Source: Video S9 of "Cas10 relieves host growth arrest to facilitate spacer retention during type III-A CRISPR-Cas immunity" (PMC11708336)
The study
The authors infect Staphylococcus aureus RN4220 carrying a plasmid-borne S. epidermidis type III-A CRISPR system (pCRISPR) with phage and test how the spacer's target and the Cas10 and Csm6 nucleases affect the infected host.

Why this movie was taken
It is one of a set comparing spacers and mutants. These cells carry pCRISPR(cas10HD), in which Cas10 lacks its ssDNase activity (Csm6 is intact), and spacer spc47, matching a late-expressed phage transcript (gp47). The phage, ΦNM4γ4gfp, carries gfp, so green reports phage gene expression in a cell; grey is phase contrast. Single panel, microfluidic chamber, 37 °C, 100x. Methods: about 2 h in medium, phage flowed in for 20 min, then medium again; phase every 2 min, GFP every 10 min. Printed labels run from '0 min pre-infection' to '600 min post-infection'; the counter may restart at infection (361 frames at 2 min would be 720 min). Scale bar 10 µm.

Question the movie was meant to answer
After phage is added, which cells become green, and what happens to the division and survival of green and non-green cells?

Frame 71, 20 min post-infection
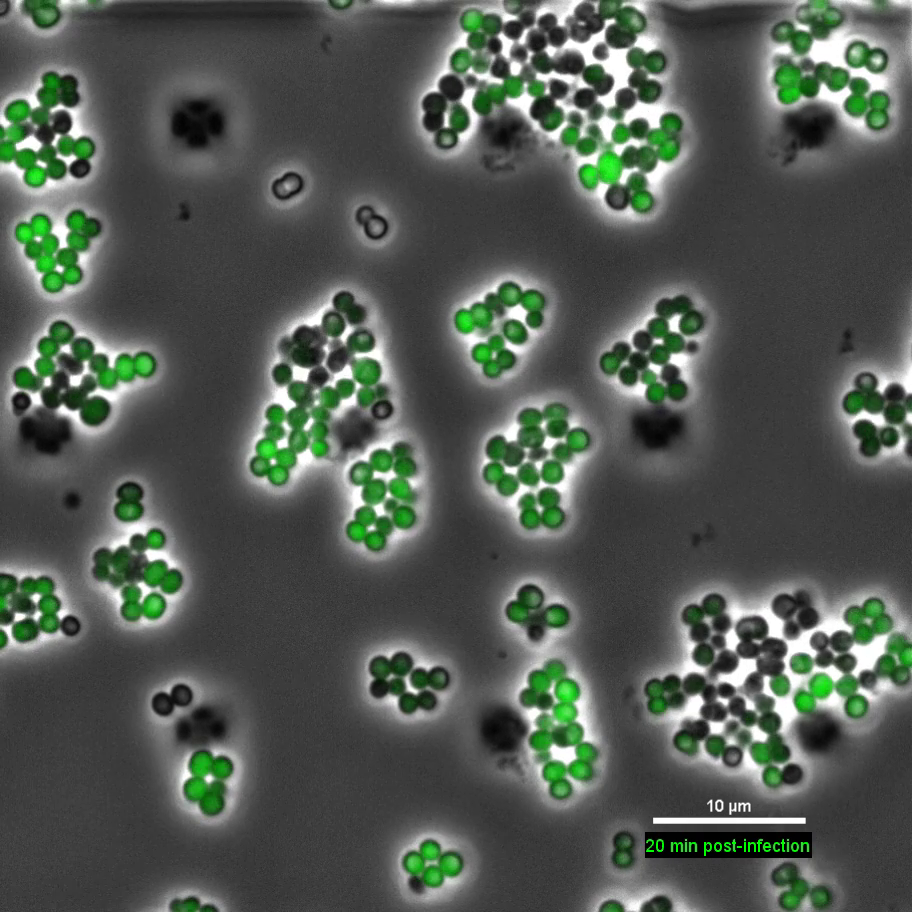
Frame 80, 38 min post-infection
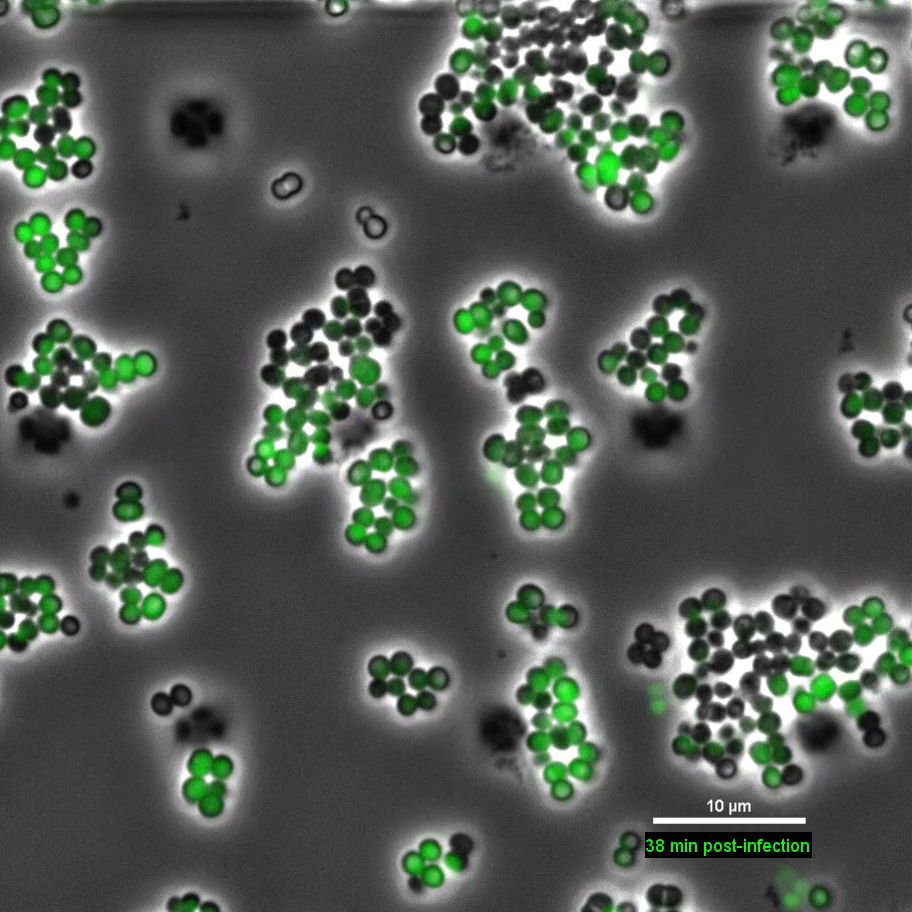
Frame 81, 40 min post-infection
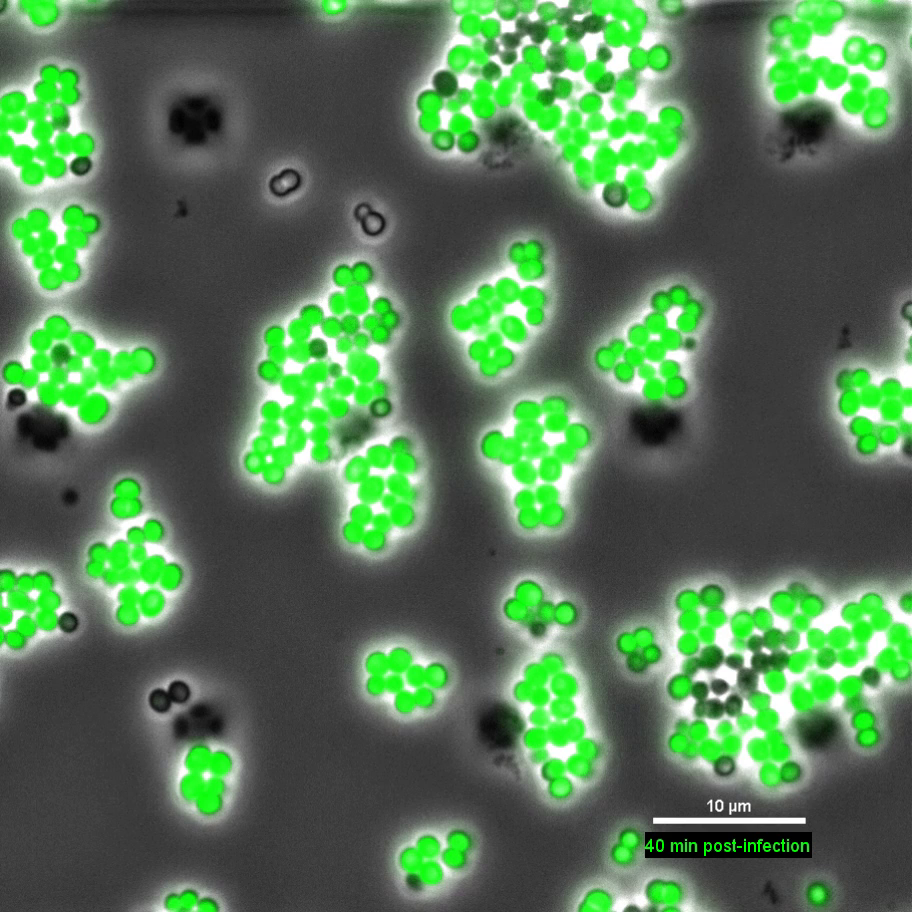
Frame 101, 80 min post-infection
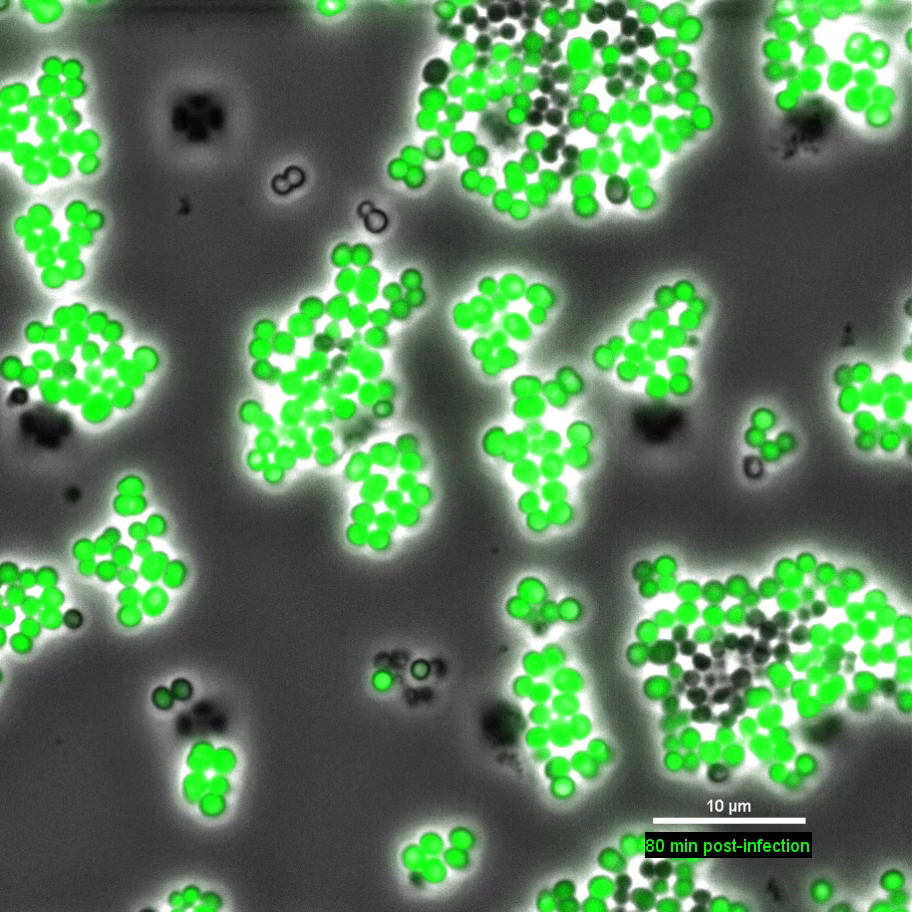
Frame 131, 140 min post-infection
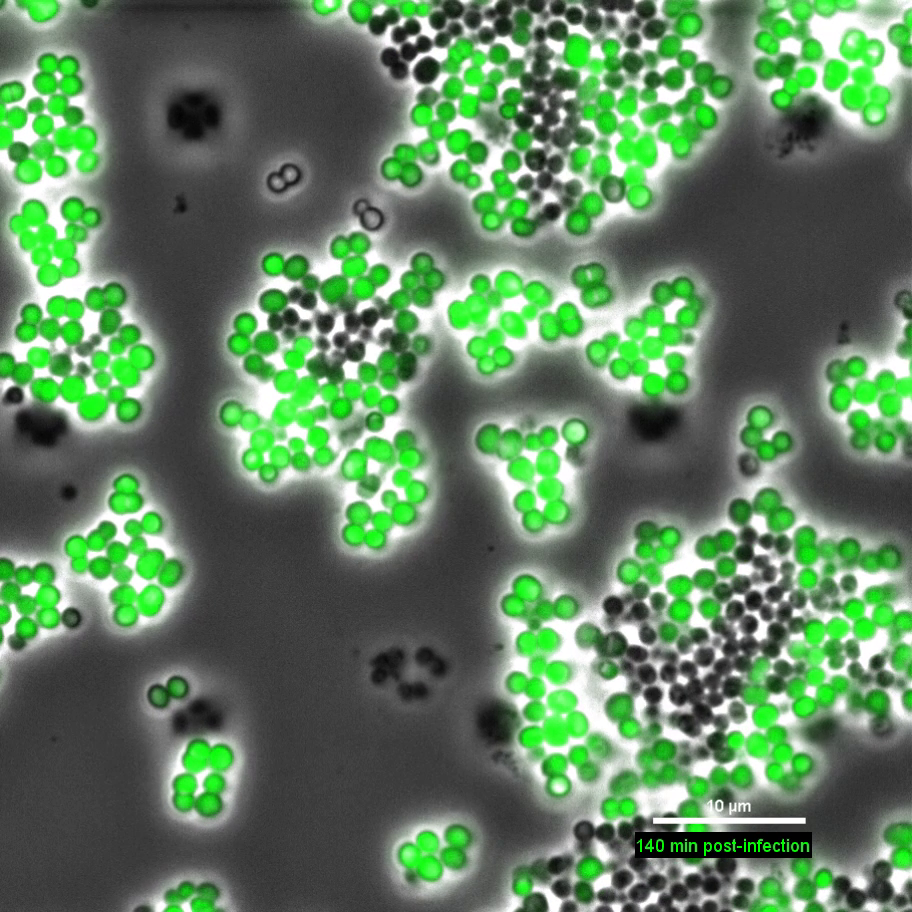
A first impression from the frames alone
A GFP-negative growing core emerges from a colony that looked almost wholly GFP-positive. At 40-84 min nearly all visible cells of the left-central colony carry GFP and only a few inner cells are dim. By 126-146 min it has a sizeable core of small GFP-negative cells, ringed partly by cells of intermediate GFP. The far-left cluster also looks almost fully labelled at 40-84 min, with perhaps one dim inner cell, and has a dark core by about 168-182 min. At the roughly 40 min doubling in the notes, one or a few unexpressed founders could explain the far-left core. The left-central core looks large for its few dim founders, so some infected cells may have silenced or cleared phage, resumed division and diluted GFP. That would be recovery without Cas10 DNase, which late targeting would not be expected to allow easily. Saturated GFP, halo and stacking may hide founders, so this is a lead.

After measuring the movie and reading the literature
Dark core grows; its founders stay untraced
A dark, dividing core does emerge inside one colony that looked almost all green, but none of its cells could be traced back to its founders; a few unlit cells, some hidden by stacking, could explain it, and the source paper prints this same colony and credits uninfected cells.

The test that would settle this, following core cells back to their founders, failed: none of 28 dark end points (10 at frame 121, 18 at 131) could be linked unbroken to 40 min. What follows separates what is seen from what is inferred.

Seen. Cells carrying a late-targeting spacer mostly light up and stop dividing after phage. In the left-central colony no resolved cell is dark at 40-80 min; 3 are at 100 min, 14 at 120, 20 at 140 and 24 at 160. This is uncommon: of 12 comparable all-green clusters, only this one had a dark core by 140 min. The other 11, about 133 cells at 40 min, held 3 dark cells. The far-left cluster, at the border, does it later.

Inferred, about 75% likely: a few unlit founders inside a stacked colony outgrew arrested neighbours. Blurred cells rise into focus, and around frames 118-121 the layer rearranges. Dark cells across the field double in about 45-50 min, close to the late pre-infection rate, so the core needs roughly three to six founders. Two dim ones are resolved at 40 min; the rest must have been hidden, which I could not count. The same takeover occurs with active Cas10 in Video S3, so it is not peculiar to the mutant.

Against this reading: four inner cells without visible GFP at 20 min prove little, because most unlit cells in the field became green by 40 min (210 fell to 49), and the 20-min display clips faint light. Dim core cells are about twice as green as a glare model predicts until 80 min, then match it. Dim cells in the lower-right colony fade similarly, and one traced chain rises then falls in GFP. Weak infection followed by dilution is therefore open, at about 12-15%. Recovery of strongly green cells within 100 min is unlikely, about 5%: green clusters did not do it here, and the preprint dates such regrowth to about 15 h.

The source paper prints this same colony at 48 and 138 min in Fig. 3C and credits uninfected, GFP-negative cells. Its authors could not follow individual fates in companion movie S3 and sorted green cells instead; fewer than a quarter of the mutant's regrew. The core is real and already reported; recovery is neither shown nor excluded.

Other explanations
(1) Weakly or abortively infected founders that were never fully arrested and diluted a little GFP: about 15%. For: twofold excess over modelled glare, its loss by frame 121, the rise-and-fall chain in lower right (1 chain) and the lower-right decline. Against: the glare model under-predicts next to the colony; no core lineage traced.
(2) Strongly green, arrested cells cleared or silenced phage and divided within 100 min: about 5%. For: fewer than 25% of sorted GFP+ cas10HD cells regrow. Against: no core in 11 of 12 all-green clusters by 140 min; preprint places renewed replication at about 15 h.
(3) Display effects alone (saturation, stale GFP, glare): about 5%. They exaggerate the all-green look and the later drop in dim signal, but cannot make the extra dividing dark cells.

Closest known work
PMC11708336 (source, opened at passages): nearest; same colony and core, credited to uninfected cells, with recovery of a minority of sorted GFP+ cells shown separately. Left over here: cluster counts, the stacking evidence and an unresolved faint signal in founders; no new biology shown.
PMC10888962 (preprint, opened at passages): non-green cells restart at about 90 min and take over; dormant cells replicate again about 15 h after phage.
PMC6892833 (not opened, search abstract): type I-F population-level immunity in which infected cells do not survive.
PMC10561596 (not opened, search abstract): single-cell timing of CRISPR clearance in E. coli.

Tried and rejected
Backward linking: failed for the core (0 of 28 end points across frames 121 and 131). In lower right 3-5 chains per end frame reached frame 81 at G-R 15-54; those reaching frame 71 read 0, but frame 71 clips faint light, so that zero is weak evidence. Orphan counts flag frames 75-134 widely, partly from linking noise; shifts seen by eye are cited instead. Dark-area growth rate: contaminated by pillars and non-growing cells, replaced by counts. Glare model: does not decide the dim cells; its transfer to frame 71 failed because of display clipping. A 10-min GFP interval was not found in the file.

